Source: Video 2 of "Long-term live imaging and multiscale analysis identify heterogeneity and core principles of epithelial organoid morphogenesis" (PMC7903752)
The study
The authors film mouse pancreas organoids and human cholangiocarcinoma (bile duct tumour) organoids for days, and measure and model behaviour from single cells to whole cultures.

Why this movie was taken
To view a whole culture in one thin foil cuvette at single-cell detail after seeding as cell clusters in matrix gel. Human cholangiocarcinoma organoids express H2B-eGFP (nuclei, shown red) and LifeAct-mCherry (F-actin, shown green). It is one 3D rendering in a box with axes in µm; the viewpoint differs between first and last frames, and the last is dimmed. Changing colours mark newly segmented objects at each time point; a colour bar below runs from time point 1. Segmentation and tracking are for display only and uncurated: an object can vanish through mis-segmentation or signal loss at cell death. The caption gives the first 10 h of a 5-day recording, one stack every 30 min; the bar's last label seems to read 10, so timing per step is unsure.

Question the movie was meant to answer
How do the seeded clusters across one culture change in shape and size over the first hours, and do they behave alike?

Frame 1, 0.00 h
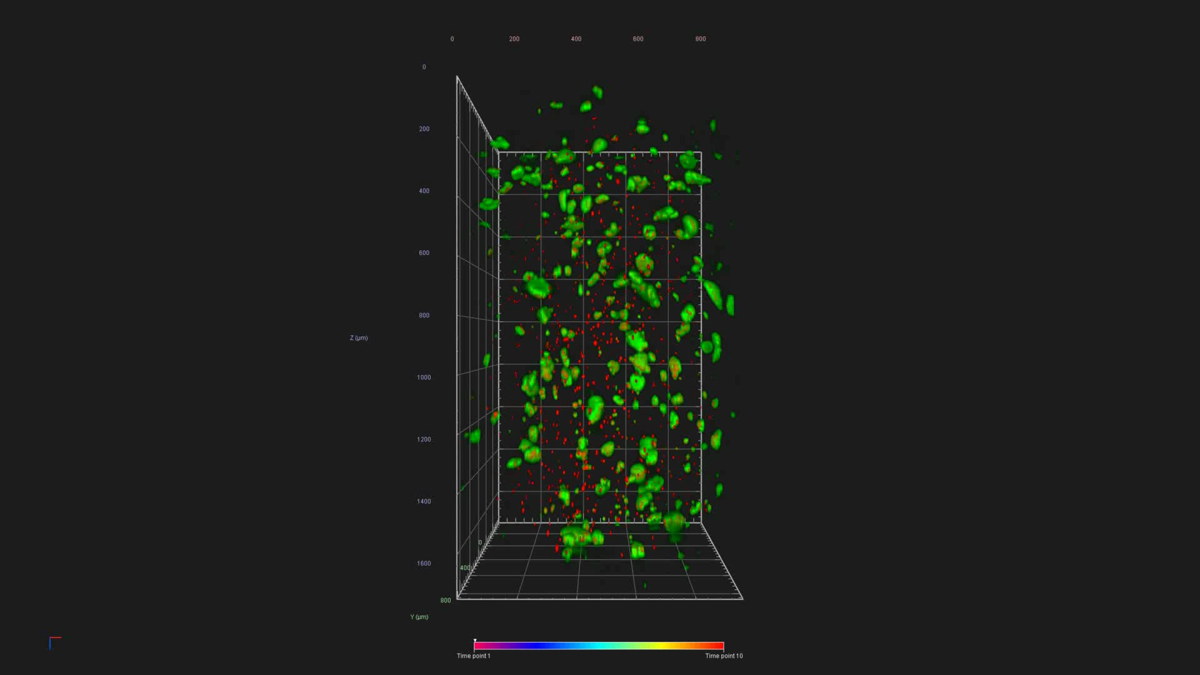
These are bile duct tumour cells, human cholangiocarcinoma, seeded as small clusters in a matrix gel that stands in for basement membrane. H2B-eGFP marks chromatin and LifeAct marks F-actin, which supports cell shape and carries the tension that rounds a cluster. In other epithelial organoids, fragments reseal, polarise with their apical surface inward and pump ions into a lumen; water follows and the organoid swells, while division adds cells. Tension, leaks or cell death can shrink it again. By following the whole culture, the experiment asks whether clusters pass through these stages together or each at its own pace.

The culture is now at its starting point and already uneven. Well over a hundred actin-rich clusters lie dispersed through more than a millimetre of gel, from few-cell pieces to bodies roughly 100 µm long. Many are bean-shaped, elongated or lobed, as expected of fragments that have not yet rounded up. A few have dark pits that could be folds or early lumens, but most show no clear cavity. Between them lie many small H2B-positive specks without a visible actin coat, probably single cells or nuclear remains left by dissociation, though weak LifeAct signal or background could also explain them.

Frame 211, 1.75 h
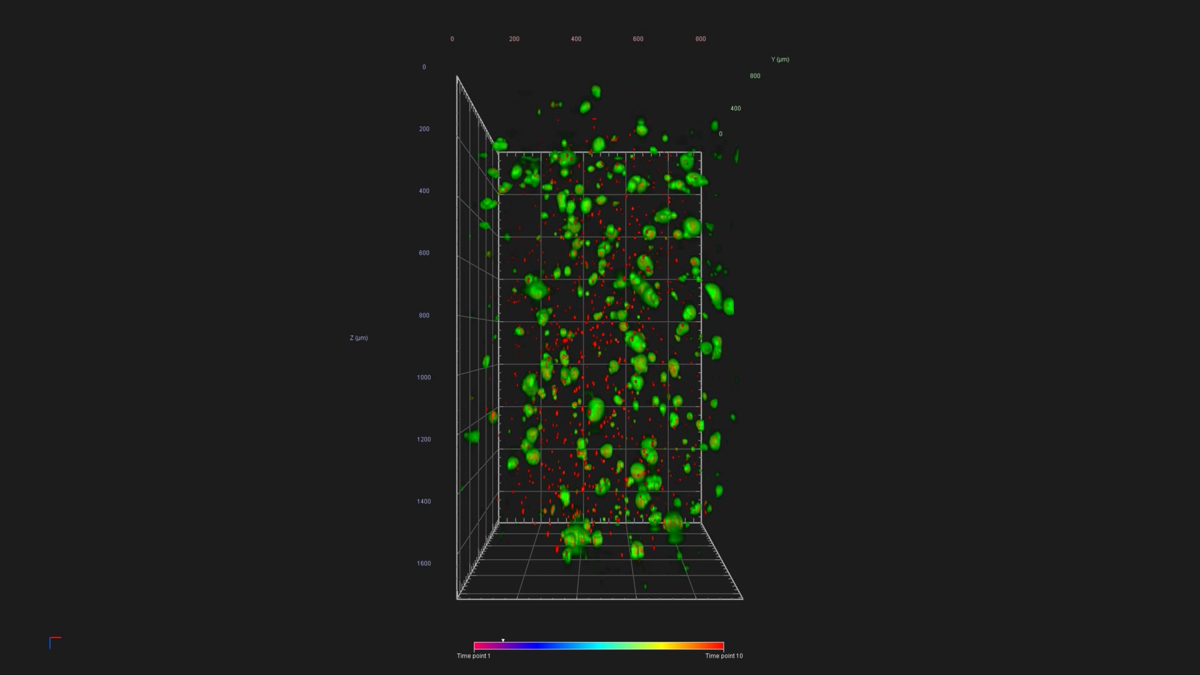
The clusters are rounding up where they sit. By the colour bar this frame is time point 2, reached by playing forward to time point 10 and then stepping backward, so the apparent shrinkage on return is rewinding, not collapse. Even at this early step, many bean-shaped fragments have become plumper and smoother: the typical length-to-width ratio falls from about 1.65 to 1.5, the largest rounding of any single step, while some elongated or lobed ones keep their form. Cortical actomyosin tension and tightening cell contacts probably drive this, since it is too fast for division to explain.

At time point 10, many clusters were rounder and some clearly larger: one near the far side of the culture had widened by roughly a third relative to now, while others changed little. Fluid entering resealed lumens would fit such fast, uneven swelling, though no cavity is clearly resolved and spreading cells could contribute. Clusters hold their positions, arguing against migration or widespread fusion. The H2B-positive specks show no obvious growth, consistent with isolated nuclei or remnants.

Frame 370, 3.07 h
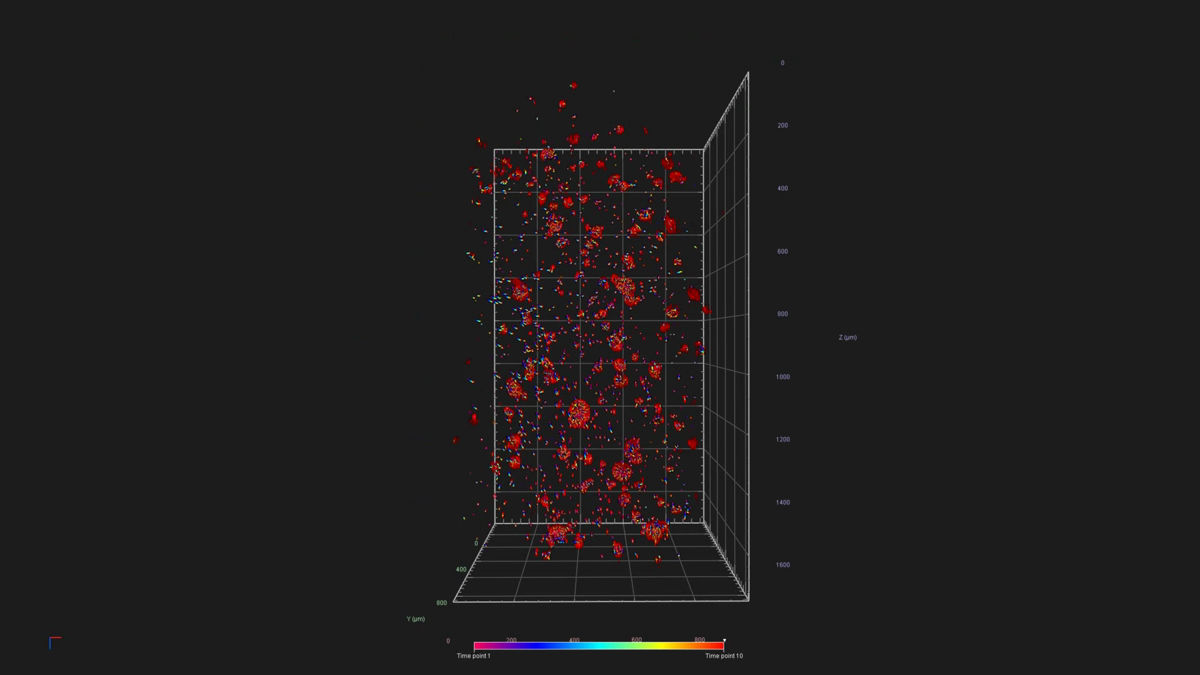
The clusters appear to go through two phases: early rounding nearly everywhere, then later swelling in a subset. In this second forward pass, most elongated and lobed fragments become more compact in the very first step and change little in shape after about time point 5, though some keep an irregular form. Most strong enlargement comes after about time point 4 or 5, and only in some bodies: one central cluster widens by nearly half but lengthens by only about a quarter, so its volume rises roughly two and a half times. Cell division is unlikely to achieve that within hours, so this order favours cells resealing first and then probably secreting fluid into a closed lumen. Neighbours that barely enlarge may still leak or lack a sealed lumen.

The actin rendering has been switched off, so LifeAct's disappearance is not actin loss. The exposed nuclei show that the large bodies contain many cells, with segmented nuclei spread across their surfaces; this fits an epithelial wall but does not establish a hollow centre. Isolated H2B-positive specks still form no visible clusters. Their short tracks suggest small displacements, some perhaps gel drift.

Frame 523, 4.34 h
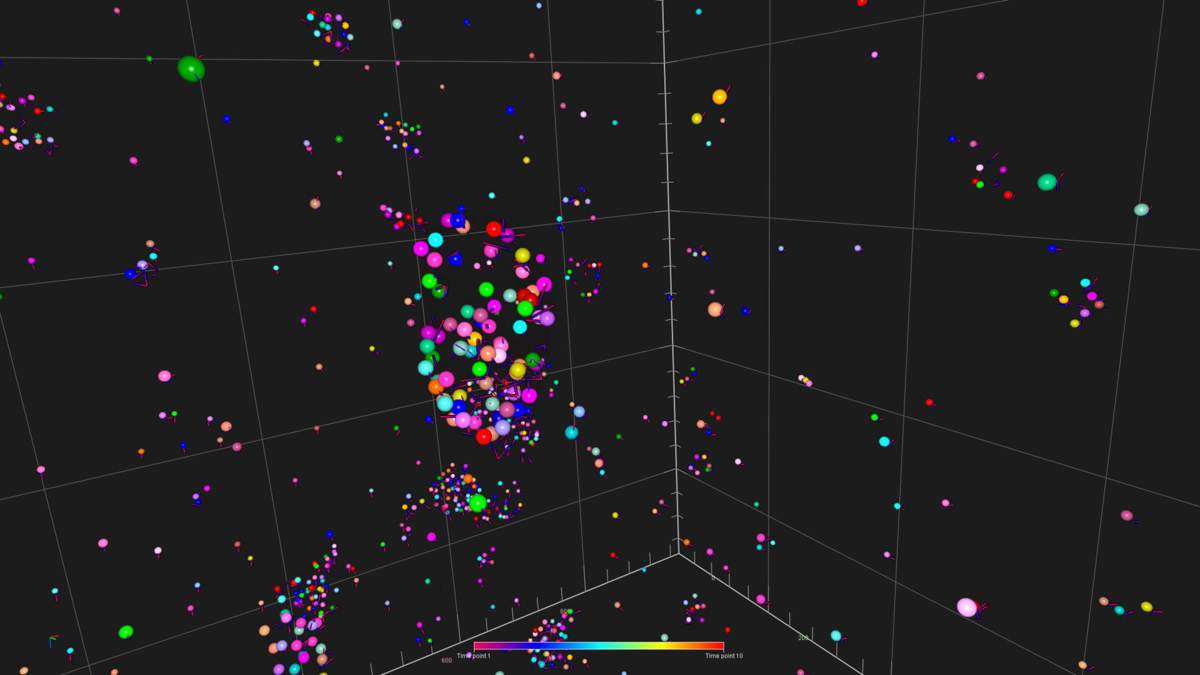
This cluster pulls its cells closer together in the first step after seeding, which supports the earlier idea that compaction precedes swelling. The tracks had shortened away as the playback wound back to the start. Now each segmented nucleus is a single marker, and the near cluster is resolved into several dozen cells. With the viewpoint almost still, its nuclei draw inward between time points 1 and 2 until the group is more than a quarter narrower and about a fifth shorter, then hold that packing at time point 3. Most markers are still present though more of them overlap, so lost cells do not explain the shrinkage. Tightening junctions and cortical actomyosin are the likely drivers; a leaking early lumen could also deflate it, and actin is hidden here.

The round cluster seen just below barely changes its spread, so the response differs between clusters and is not shrinkage of the whole gel. Isolated nuclei stay scattered with short trails, showing no gathering into clusters. No division or death can be called, since new colours and missing markers may be segmentation errors.

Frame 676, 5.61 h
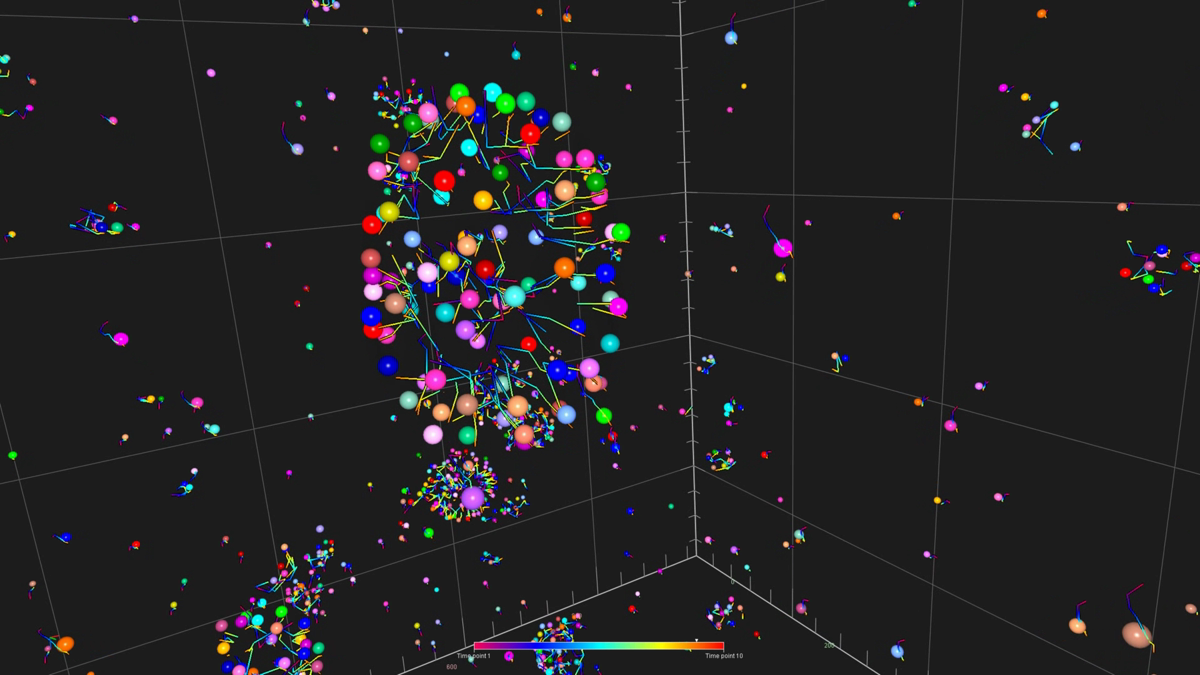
The near cluster has switched from tightening to swelling. Its nuclei stay packed until about time point 5, then move apart at every step until time point 10, when the group is about 1.8 times as wide as at its tightest and at least a third taller, measured before the view moves closer and the playback steps back to time point 9. Their tracks run mostly outward in nearly every direction, and the marker count rises little if at all above its starting value, so existing cells are being spaced out rather than many being added. Such coordinated expansion fits an epithelial wall stretched by fluid pumped into a sealed lumen, probably by ion transport with water following. The early tightening could then have been a leaking lumen deflating before it resealed, as well as contraction. With actin and any cavity unseen, active spreading of cells remains possible.

The round cluster seen below widens much less, and some smaller groups enlarge little, so swelling is set by each cluster rather than by the gel. Isolated nuclei leave longer, often bent trails but build no visible clusters.

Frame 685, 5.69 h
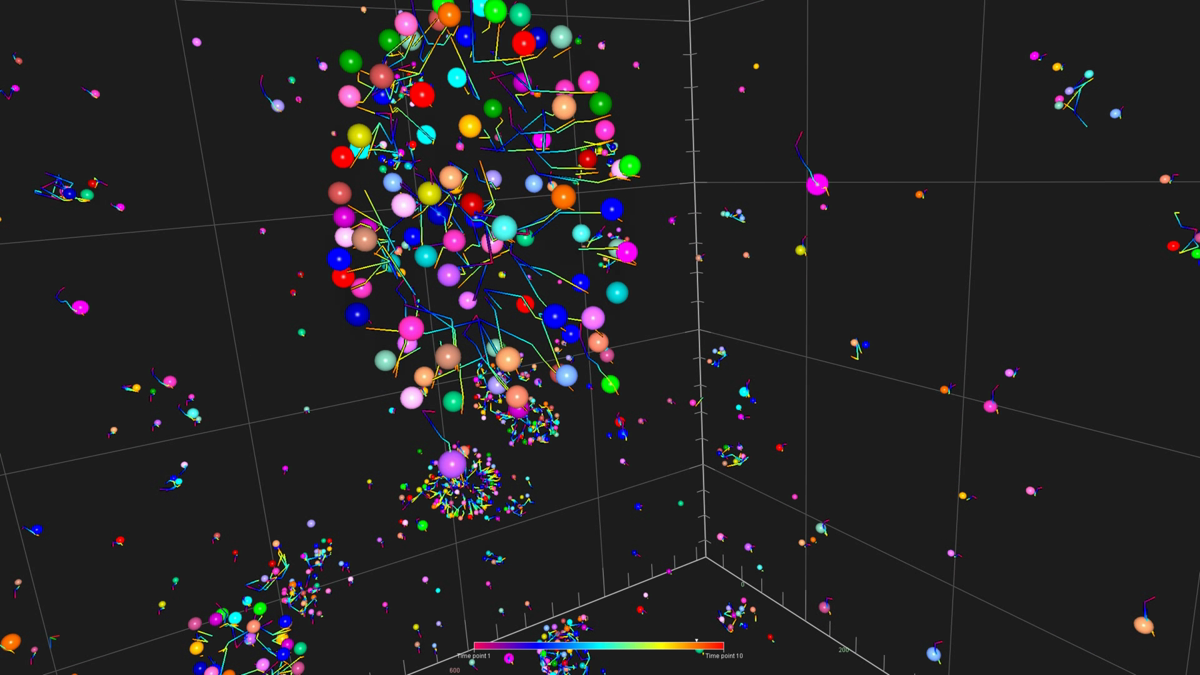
The near cluster stays in its swollen state. The same nuclei keep the same arrangement and tracks while the view moves closer, so its apparent growth here is not further swelling and no culture time seems to pass.

The shifting perspective does help with structure. Early track segments lie mostly deeper in the group and late ones toward its edge, with nuclei at their outer ends and crowded along the flanks. That is what an inflating epithelial shell would look like, probably driven by luminal fluid, although the open gaps between nuclei do not prove a lumen because cytoplasm and actin are not drawn.

The round cluster seen just below hardly shifts as the near one slides past, so it lies well behind and is not an adjacent neighbour. Its tracks also fan outward, fitting an expansion of its own that is smaller than the near cluster's. How unequal the two really are still needs comparison at matched depth.

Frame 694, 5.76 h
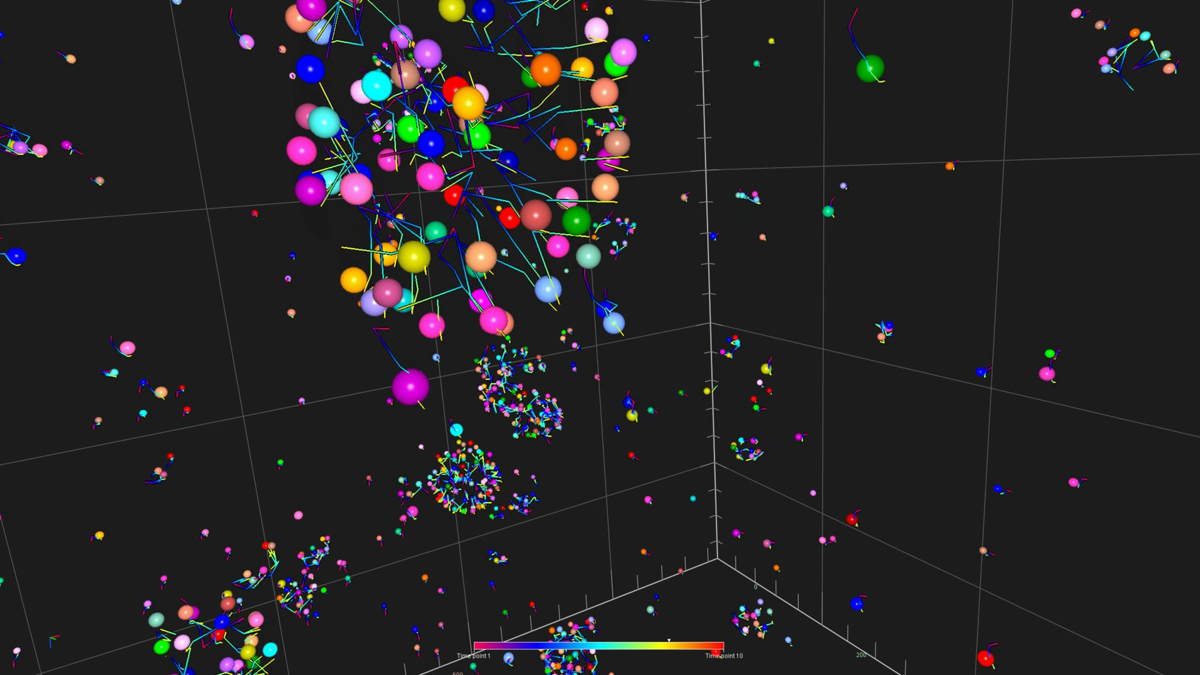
The near cluster is seen one step earlier in its swelling, at time point 8 instead of 9. Every track loses its last orange segment at once as the nuclei jump back together; after that only the viewpoint moves closer. Read in true order, the outer nuclei move apart from 8 to 9. The group is roughly 5 to 10% narrower at time point 8, about the same change as in the neighbouring steps, so with the outward tracks it suggests that fluid entry, if that is the driver, was still continuing at this stage. Fewer nuclei are visible here, but some leave the view and others may be missed, so neither division nor death follows.

Isolated nuclei beside the cluster and far from it have trails pointing in a similar direction. This favours gel drift or settling over pushing by the swelling organoid. The organoid's tracks fan outward instead, so drift alone cannot explain its expansion.

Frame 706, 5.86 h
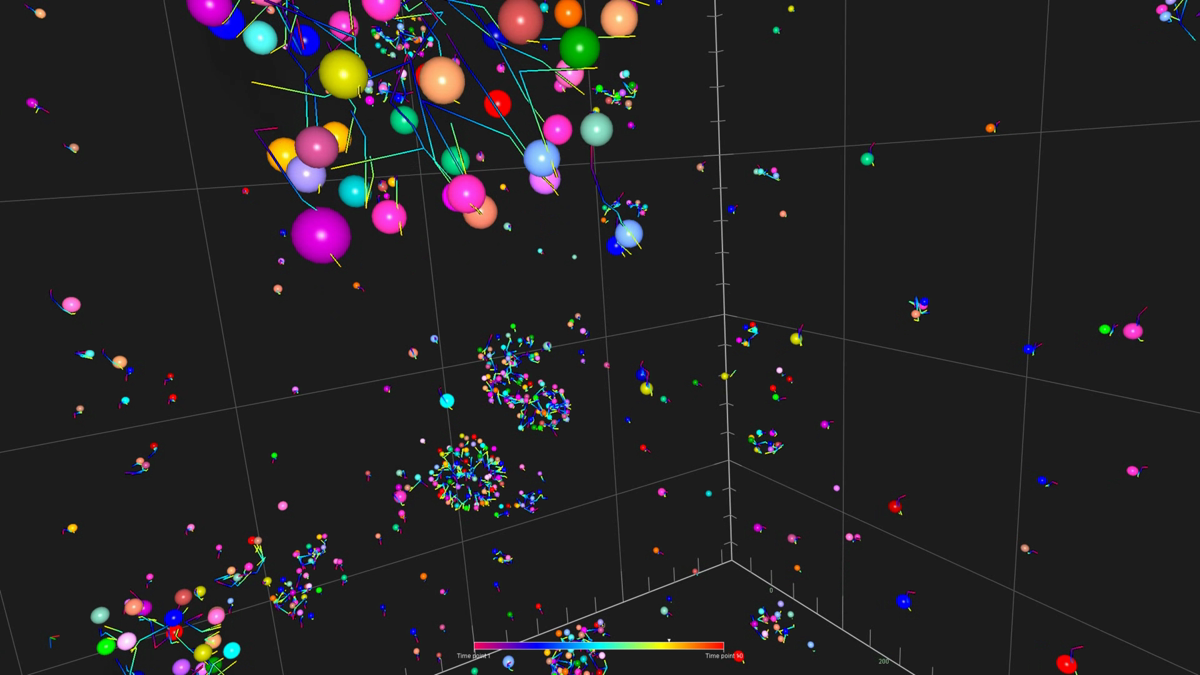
The culture shows no new behaviour here: the nuclei keep their arrangement and tracks while the view moves closer, so the near cluster's enlargement is not swelling.

The approach does clarify which movements are shared. The lone nucleus beneath the near cluster shifts and grows faster than the cluster's nuclei, so it probably lies nearer the viewer, outside the epithelium. Its long early track segment and short late end resemble those of an isolated nucleus far across the gel, seen at the start of this interval. Such similarity favours matrix settling or sample drift, mostly in the early steps, over active crawling. The organoid's late track ends still point outward on opposite flanks, as expected if expansion adds to that drift.

Farther back, a rounded cluster and a two-lobed one contain many nuclei. One lobe has a nucleus-poor middle, possibly an early lumen; the two lobes could be abutting organoids or one unrounded fragment.

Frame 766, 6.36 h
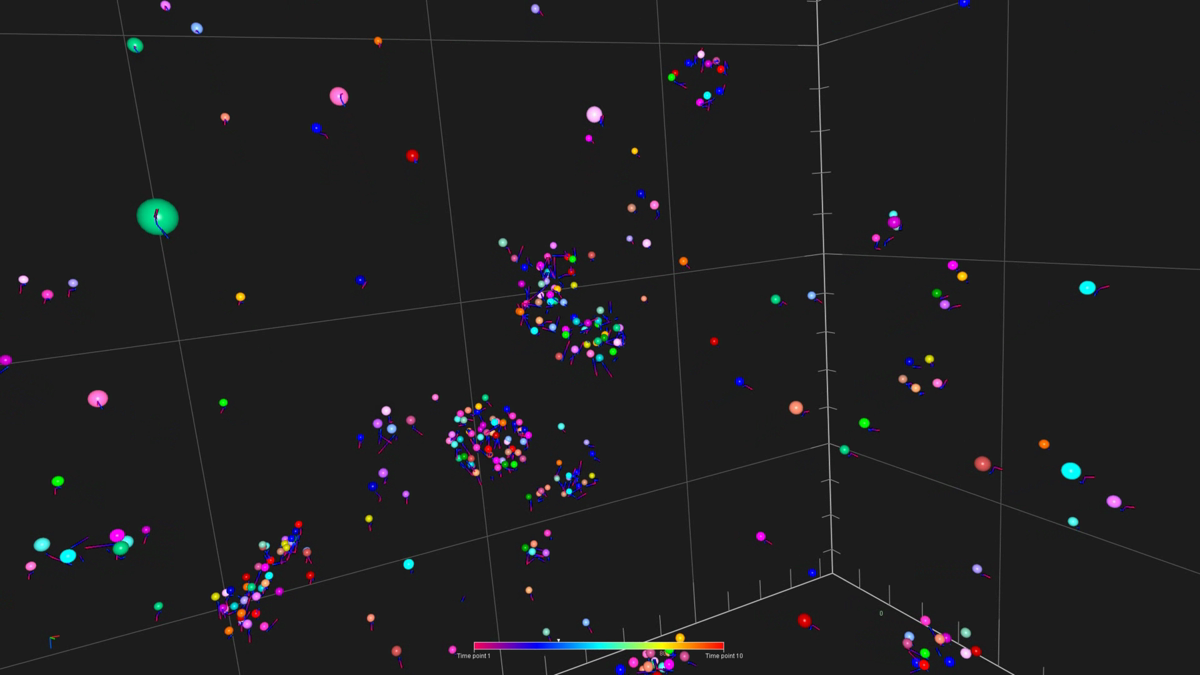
The distant organoids are being shown at younger ages: playback has run backward from time point 8 to 4, so the shortening tracks are rewinding and most apparent enlargement is the view moving in. Read forward, the rounded cluster clearly expands. It looks hardly wider here although the approach has magnified the background by about a fifth or more, so it was roughly a fifth narrower at time point 4. Any change in the two-lobed cluster is smaller and hard to separate from magnification, which again suggests that each cluster swells at its own pace.

A small group of about ten nuclei already forms a ring around a nucleus-free middle, consistent with an early epithelial wall and lumen, though actin would be needed to confirm it. An irregular, elongated group is drawn out at both ages, so rounding is not universal.

Isolated nuclei keep clear early trails with neighbours pointing alike, which supports gel settling or drift soon after seeding over active crawling.

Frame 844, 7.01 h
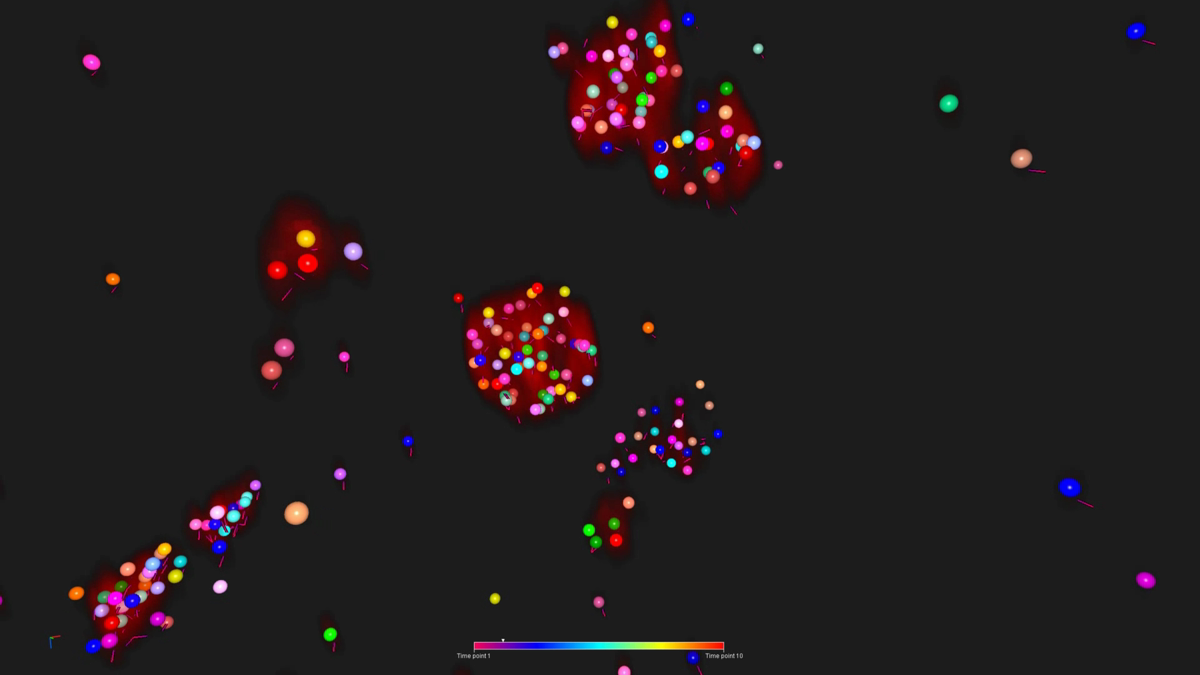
The culture is back in its first steps after seeding, where whole clusters mostly move together. Playback rewinds to time point 1, then returns to 2, so no lasting biological change separates these views. At time point 2, cells inside clusters and isolated nuclei carry similar short trails, their direction varying gradually across the field. This further supports gel settling or sample drift over crawling. Between these two steps a loose small group beside the round cluster draws in by about a sixth, while the round cluster keeps its spread, so early tightening depends on the cluster's starting form.

The H2B-eGFP signal is being faded in, which is not new expression, and it shows what the markers miss. One body with only three or four markers has signal well beyond them, so marker counts undercount cells. The round cluster is already compact and smooth at time point 1, so it probably resealed or was seeded round. Its signal fills the outline, but blur prevents ruling a lumen in or out. The two lobes appear joined on one side below a cleft, favouring one unrounded fragment or abutting organoids over well-separated ones. The elongated group remains drawn out.

